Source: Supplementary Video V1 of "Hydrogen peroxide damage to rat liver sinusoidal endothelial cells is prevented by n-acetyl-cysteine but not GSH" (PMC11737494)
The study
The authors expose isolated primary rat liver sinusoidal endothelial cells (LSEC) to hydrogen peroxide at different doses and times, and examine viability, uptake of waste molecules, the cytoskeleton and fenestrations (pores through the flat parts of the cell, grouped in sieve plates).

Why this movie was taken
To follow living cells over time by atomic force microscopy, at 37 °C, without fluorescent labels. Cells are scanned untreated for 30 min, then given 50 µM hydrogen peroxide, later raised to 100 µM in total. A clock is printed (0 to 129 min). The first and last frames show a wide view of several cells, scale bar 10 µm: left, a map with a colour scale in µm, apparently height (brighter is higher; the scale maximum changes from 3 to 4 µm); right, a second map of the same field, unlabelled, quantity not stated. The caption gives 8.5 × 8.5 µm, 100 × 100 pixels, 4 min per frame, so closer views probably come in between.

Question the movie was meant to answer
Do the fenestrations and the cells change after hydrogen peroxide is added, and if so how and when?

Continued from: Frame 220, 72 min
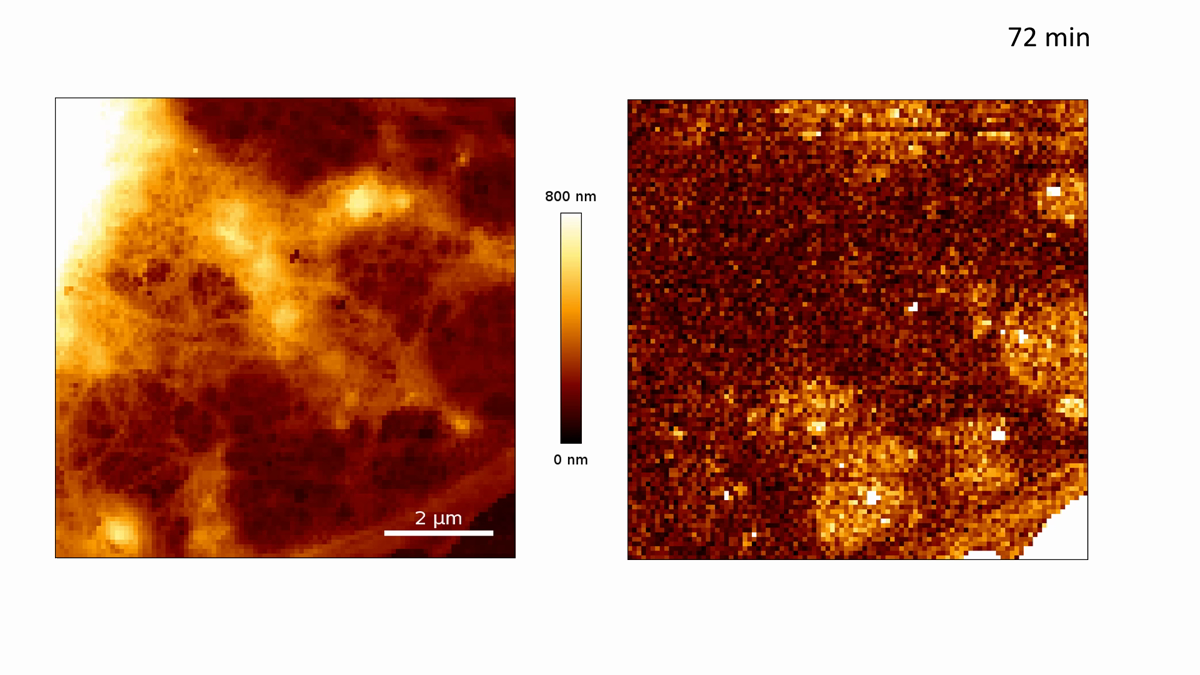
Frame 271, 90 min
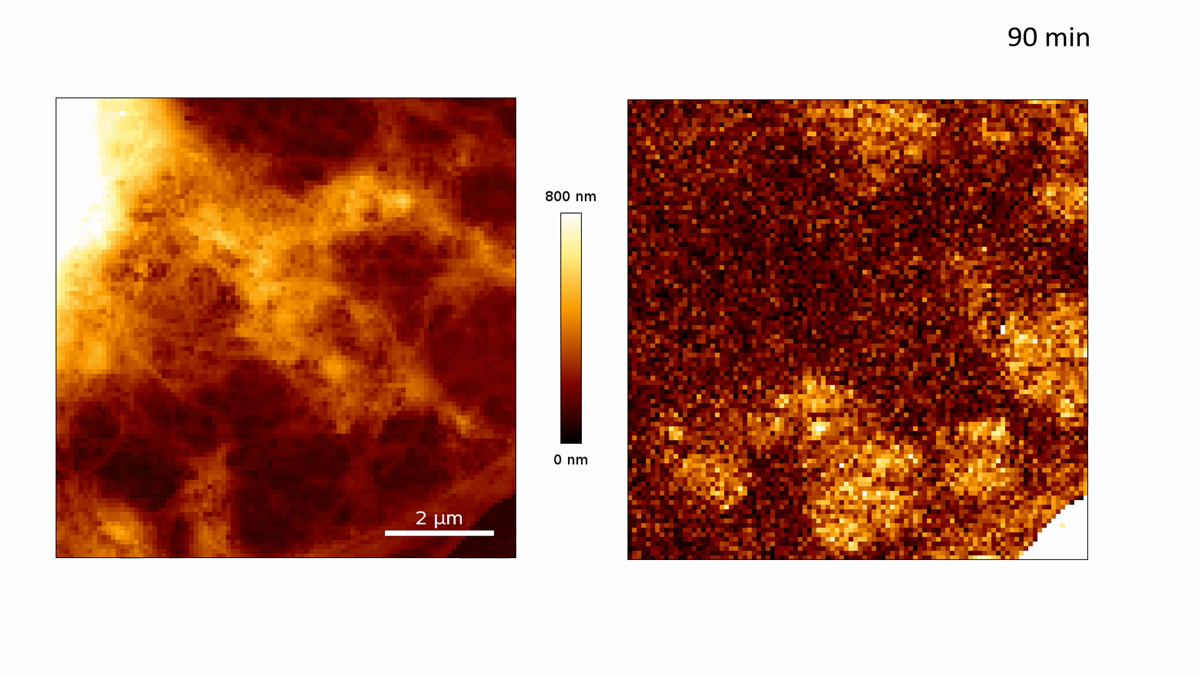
The cell has finished sealing its sieve plates, and nothing in view clearly reopens. The few points that still reached the substrate value at 72 min are almost all lost by 75 min, and through 90 min, half an hour after the second dose, only shallow dimples remain. Untreated pores turned over within minutes, so some 15 minutes without clear reopening suggests that pore formation has stopped, not just that closure has sped up. Bare substrate still registers with a sharp edge, which further weakens tip failure as the explanation.

The plates persist as thin patches that hold their places in the second map, and one toward the lower tall lump becomes more distinct from about 81 min. Membrane therefore probably spans the old pores without the plates filling with thick cytoplasm. The tall lumps flatten and break up, most obviously between 87 and 90 min, so organelles or cytoplasm still redistribute locally, although the sheet as a whole shows no measurable movement between scans.

The free margin does not retract; a small notch of exposed substrate beside it disappears by 81 min, through local spreading or slight drift.

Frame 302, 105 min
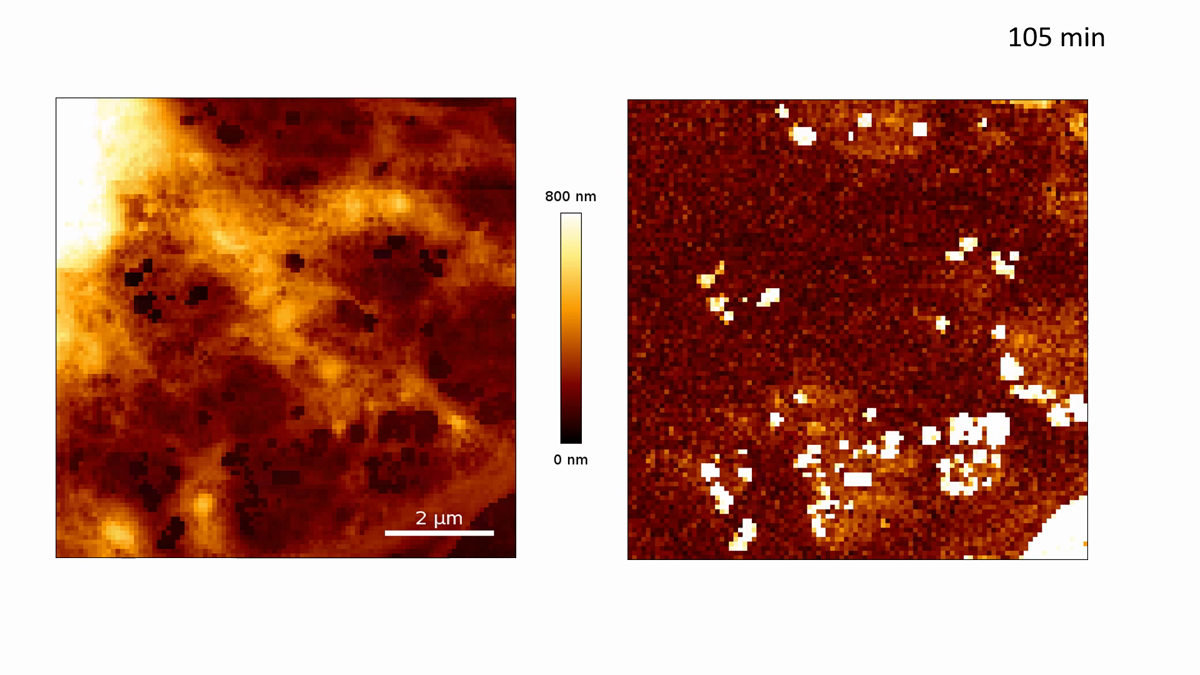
The cell reopens holes through its sealed sheet, so my 90 min suggestion that pore formation had stopped was too strong. Small openings appear by 93 min, about 34 minutes after the second dose, mainly in plates nearer the free edge; they multiply by 96 min, including beside the cell body, and are larger by 105 min. They sink toward substrate height and match its second-map value. By 105 min the open area again equals that of the untreated sheet, but in about 40 openings rather than 60–90.

Unlike untreated pores, which regrouped between scans, many of these holes stay put and widen. Several lie along plate rims while some plate centres remain covered. Behind the free edge, neighbours merge into gaps up to about half a micrometre, wider than normal fenestrations. Intervening cytoplasm also settles lower, but the margin holds, so this is not general retraction.

Peroxide breakdown could let the cell restore its pore machinery; growth without re-division instead suggests a weakened scaffold. A tip cleaning itself could reveal hidden pores, and the second map is less noisy, but stepwise widening favours real opening.

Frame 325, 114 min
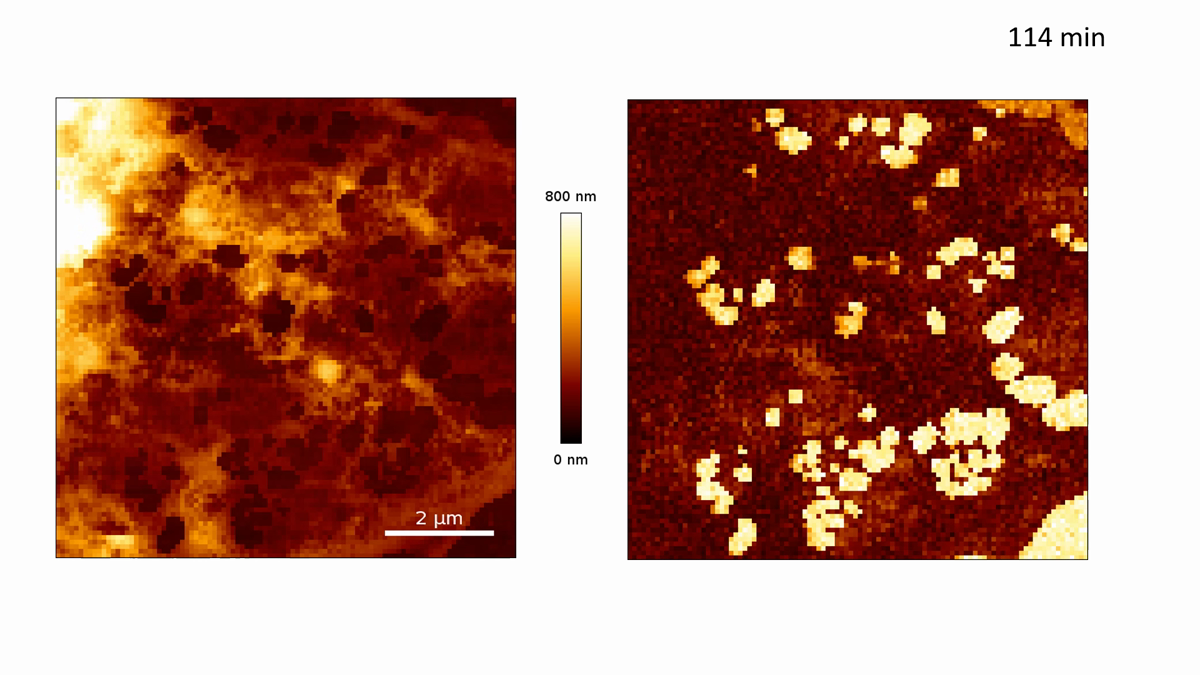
The cell stays almost still until 111 min, then its thicker cytoplasm collapses within a single scan interval. Through 111 min the holes widen slowly in place, while the lumps and ridges between plates barely move, unlike the mobile organelles of the untreated cell. By 114 min the ridges have sunk and fragmented, the edge of the cell body is lower, and new holes up to about half a micrometre pierce cytoplasm that had been several hundred nanometres thick. These are perforations outside the sieve plates rather than ordinary fenestrations.

Older holes keep their places and enlarge without being re-divided, which weakens the recovery option I raised at 105 min. Energy failure or oxidative damage to the cytoskeleton and membrane, with leakage of cell contents, could explain sudden deflation, but nothing here measures viability. The substrate also reads lower in the second map, so a change in probe or force may contribute. The free margin remains attached, so the cell is thinning and perforating without retracting.

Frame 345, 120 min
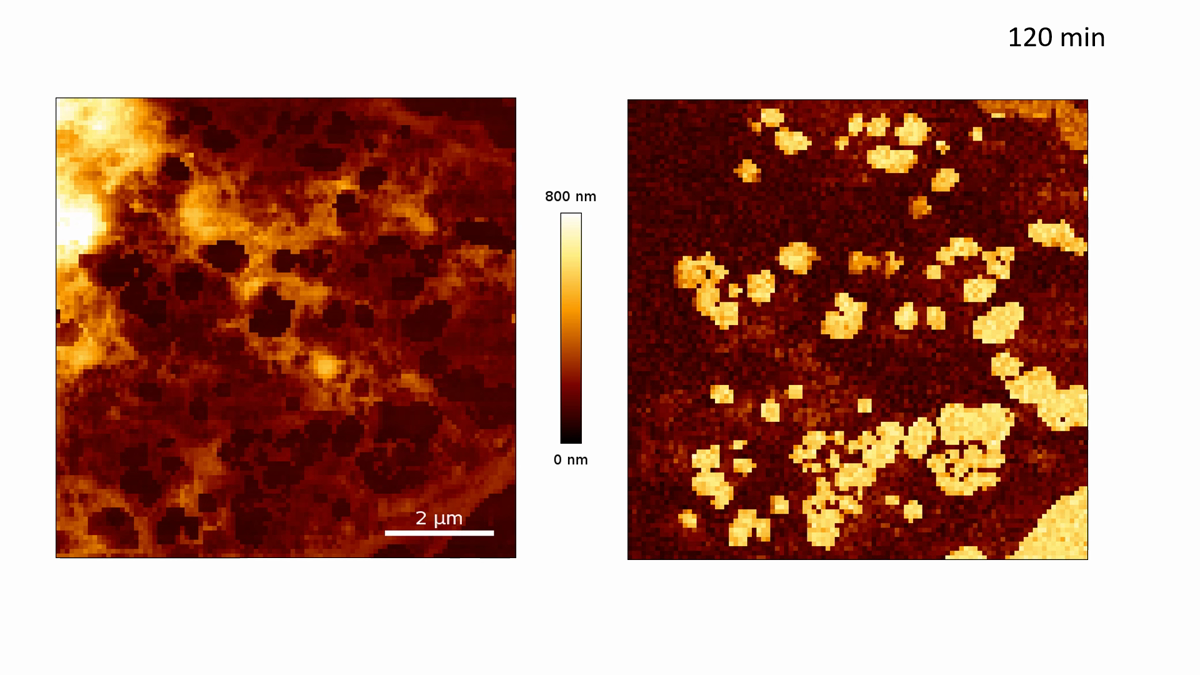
The cell is now losing its thin sheet hole by hole, with no visible resealing. Most new and wider openings appear by 117 min; from then to 120 min they mainly grow at their edges. The hole in the thick cytoplasm between the plates widens from about half to three quarters of a micrometre, new ones open beside it and near the cell body, and bridges in the large plate near the free edge erode until pores merge into gaps about a micrometre across. All register at the bare-substrate value in the second map, so they are probably fully open.

The remaining ridges and lumps barely move and form a ragged lace around the holes. Growth without re-division fits a dying cell whose membrane and cortex no longer repair, perhaps from ATP loss or oxidised scaffold proteins, though repeated probing may help tear weakened cytoplasm. The slight displacement of the free margin roughly matches the field's drift, so the cell still fails by perforation, not by clear retraction.

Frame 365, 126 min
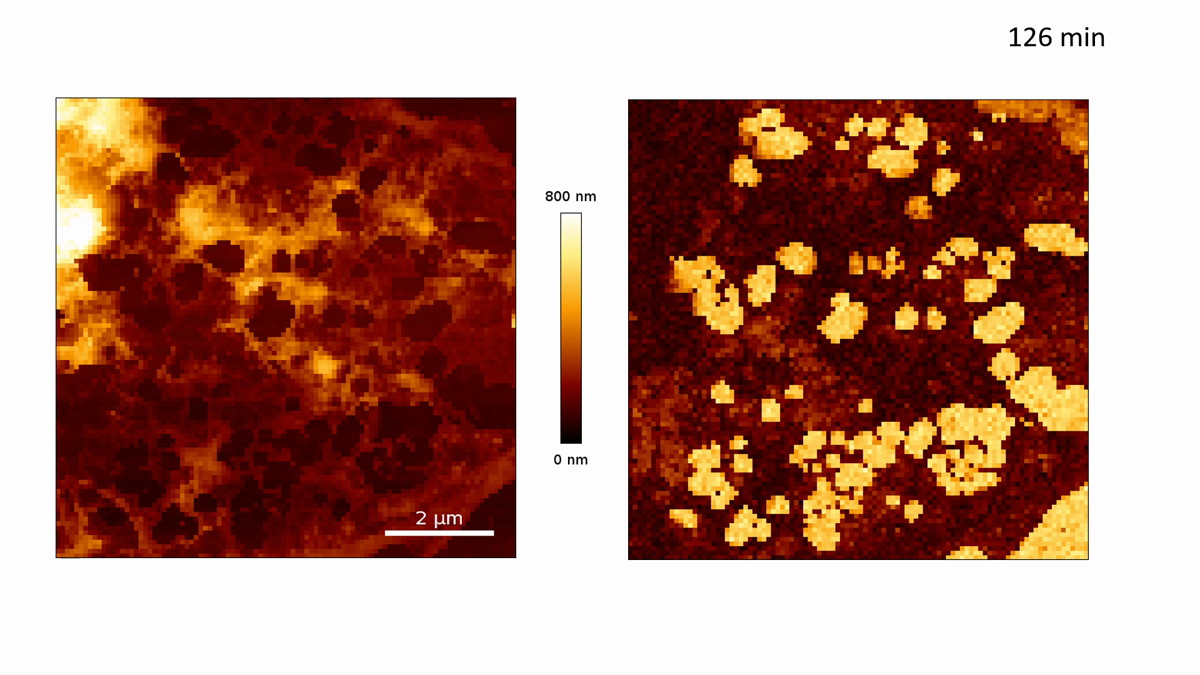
The cell keeps losing sheet, though more slowly than between 111 and 117 min, with neighbouring holes fusing rather than many new ones opening. Little changes by 123 min. By 126 min, holes in the group along the upper edge of the cell body have joined into one gap nearly a micrometre long, and those in the plate beside the cell body are almost continuous, as the remaining bridges give way. The large hole in the thick cytoplasm loses an irregular tag at its rim but hardly widens, and the surrounding ridges stay fixed.

The sheet below the cell body also reads lower in height and higher in the second map. Levelling could explain the first, but the two together suggest thinning cytoplasm over hard support, perhaps the next area to perforate.

Most hole outlines are almost unchanged, so the lace behaves like a passive, failing scaffold, not living cortex that re-divides its pores. The free margin still holds. Without a viability marker, death remains an inference.

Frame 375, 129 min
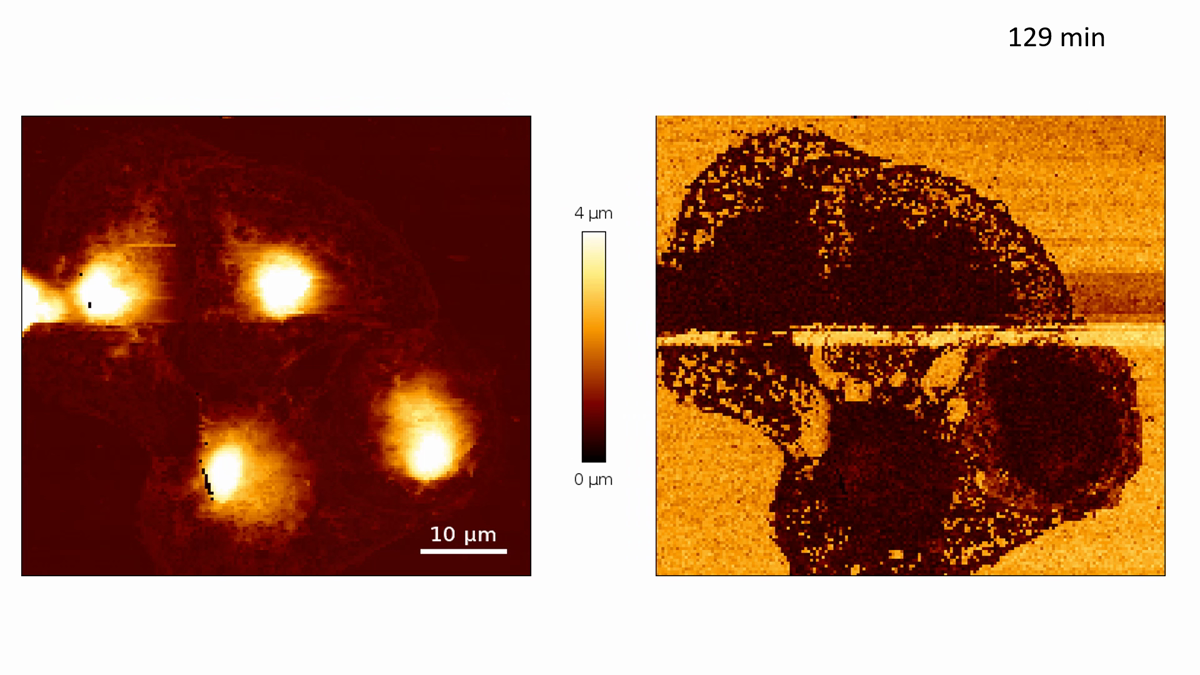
The endothelial cells are perforated throughout their thin peripheries, not only where the probe scanned repeatedly. The switch back to the wide view shows substrate-level openings in the outer sheets of three of the four cells, covering roughly 12–22% of the sampled sheet against 3% or less at 0 min, so repeated local probing alone cannot explain the damage. At this coarse resolution, many are probably enlarged gaps rather than normal fenestrations.

Neighbours that looked continuous at 0 min now have bare gaps up to about 3 µm wide between them: cell contacts have probably parted, or the border cytoplasm has been lost. The free margin of the lowest cell has also drawn in by about 2 µm on the side away from the scanned area, so my emphasis on absent retraction holds only locally. The cell at the far side keeps most of its free outline, and its rim is almost unperforated; the rim reads moderately above the cell centre in the second map, as the sealed plates did before they opened. The response therefore may differ between cells.

All four tall centres remain attached, and the formerly lower one now seems to reach 4 µm, perhaps from rounding, though levelling is uncertain. The straight band crossing several cells is a scan disturbance. Thin sheets and contacts therefore fail before cell bodies detach; without untreated or viability controls here, peroxide-induced death remains an inference.

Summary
Liver sinusoidal endothelial cells filter plasma through fenestrations, open pores grouped in sieve plates within very thin cytoplasm; from other work, an actin-spectrin scaffold holds them open (PMC7311612). Untreated (0–30 min), the close-scanned cell remodelled its pores constantly: neighbours merged into gaps about 1 µm wide by 23 min, and these were re-divided by 26 min. After 50 µM peroxide (30 min), pores stayed open but the sheet became nearly still: relative movement of its parts fell from about 0.3 µm per scan to 0.1 µm or less from 34 min, with only local merging and re-division. After the 100 µM dose (59 min), pores closed across the field, from about 100 open at 60 min to 10 at 72 min; through 90 min almost none were open, while the plates remained as thin patches. From 93 min holes opened again, but many stayed in place and widened without re-division. Between 111 and 114 min the thicker cytoplasm sank and was pierced; holes then grew and fused until 126 min. At 129 min three of the four cells had perforated peripheries and gaps had opened between neighbours, but all four tall centres remained attached. Oxidised scaffold proteins or falling ATP probably underlie the loss of movement and repair.

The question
Largely answered for one cell. Fenestrations and cells change after peroxide in stages, and the movie marks both doses. After 50 µM the first change is arrest: pores remain but the sheet largely stops moving by 34–40 min. Within about 4–7 min of 100 µM closure begins, and it is nearly complete by 72 min. Sealed plates last to 90 min, holes widen from 93 min, and cytoplasm collapses at 111–114 min. Compare 20, 23 and 26 min with 43–55 min for the arrest, 60 with 72–90 min for closure, and 105 with 114–126 min for damage; the 0 and 129 min wide views show damage beyond the scanned area. The cause is less clear. The second dose followed the first in the same cell, so a delayed effect of 50 µM cannot be separated from 100 µM; there is no untreated control of equal length, and gaps have also been seen in an untreated control cell after 80 min of repeated probing (PMC7311612); tip fouling could exaggerate closure.

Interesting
1. Movement stopped about half an hour before pores closed. Holding a pore open and shifting or rebuilding it may therefore differ in peroxide sensitivity. Elsewhere 50 µM peroxide cut mean fenestration speed by over 80% (PMC12781066). Fairly sure of the slowing, unsure of its cause. Test with untreated cells scanned equally long, and 50 µM alone with live actin and spectrin imaging.

2. Closed plates persisted as thin patches, and holes later appeared within them and along their rims. Pore opening and plate identity may be controlled separately. Moderately sure of the persistence; the mechanism is a guess. Test with electron microscopy of plates fixed during closure.

3. Late holes widened in place, whereas untreated gaps were re-divided within minutes. Loss of re-partitioning may mark the shift from regulated pores to damage. Fairly sure of the contrast, unsure of its cause. Test with ATP and membrane-leak reporters, and peroxide washout or catalase at different times.

4. At 129 min the far-side cell kept an almost unperforated rim beside damaged neighbours. Its free outline had mostly not pulled in, so it may resist peroxide or still be at the sealed stage. Low confidence: one cell at coarse resolution, with a scan disturbance across the view. Test by imaging many cells with antioxidant and viability reporters, then counting fenestrations in the same cells.

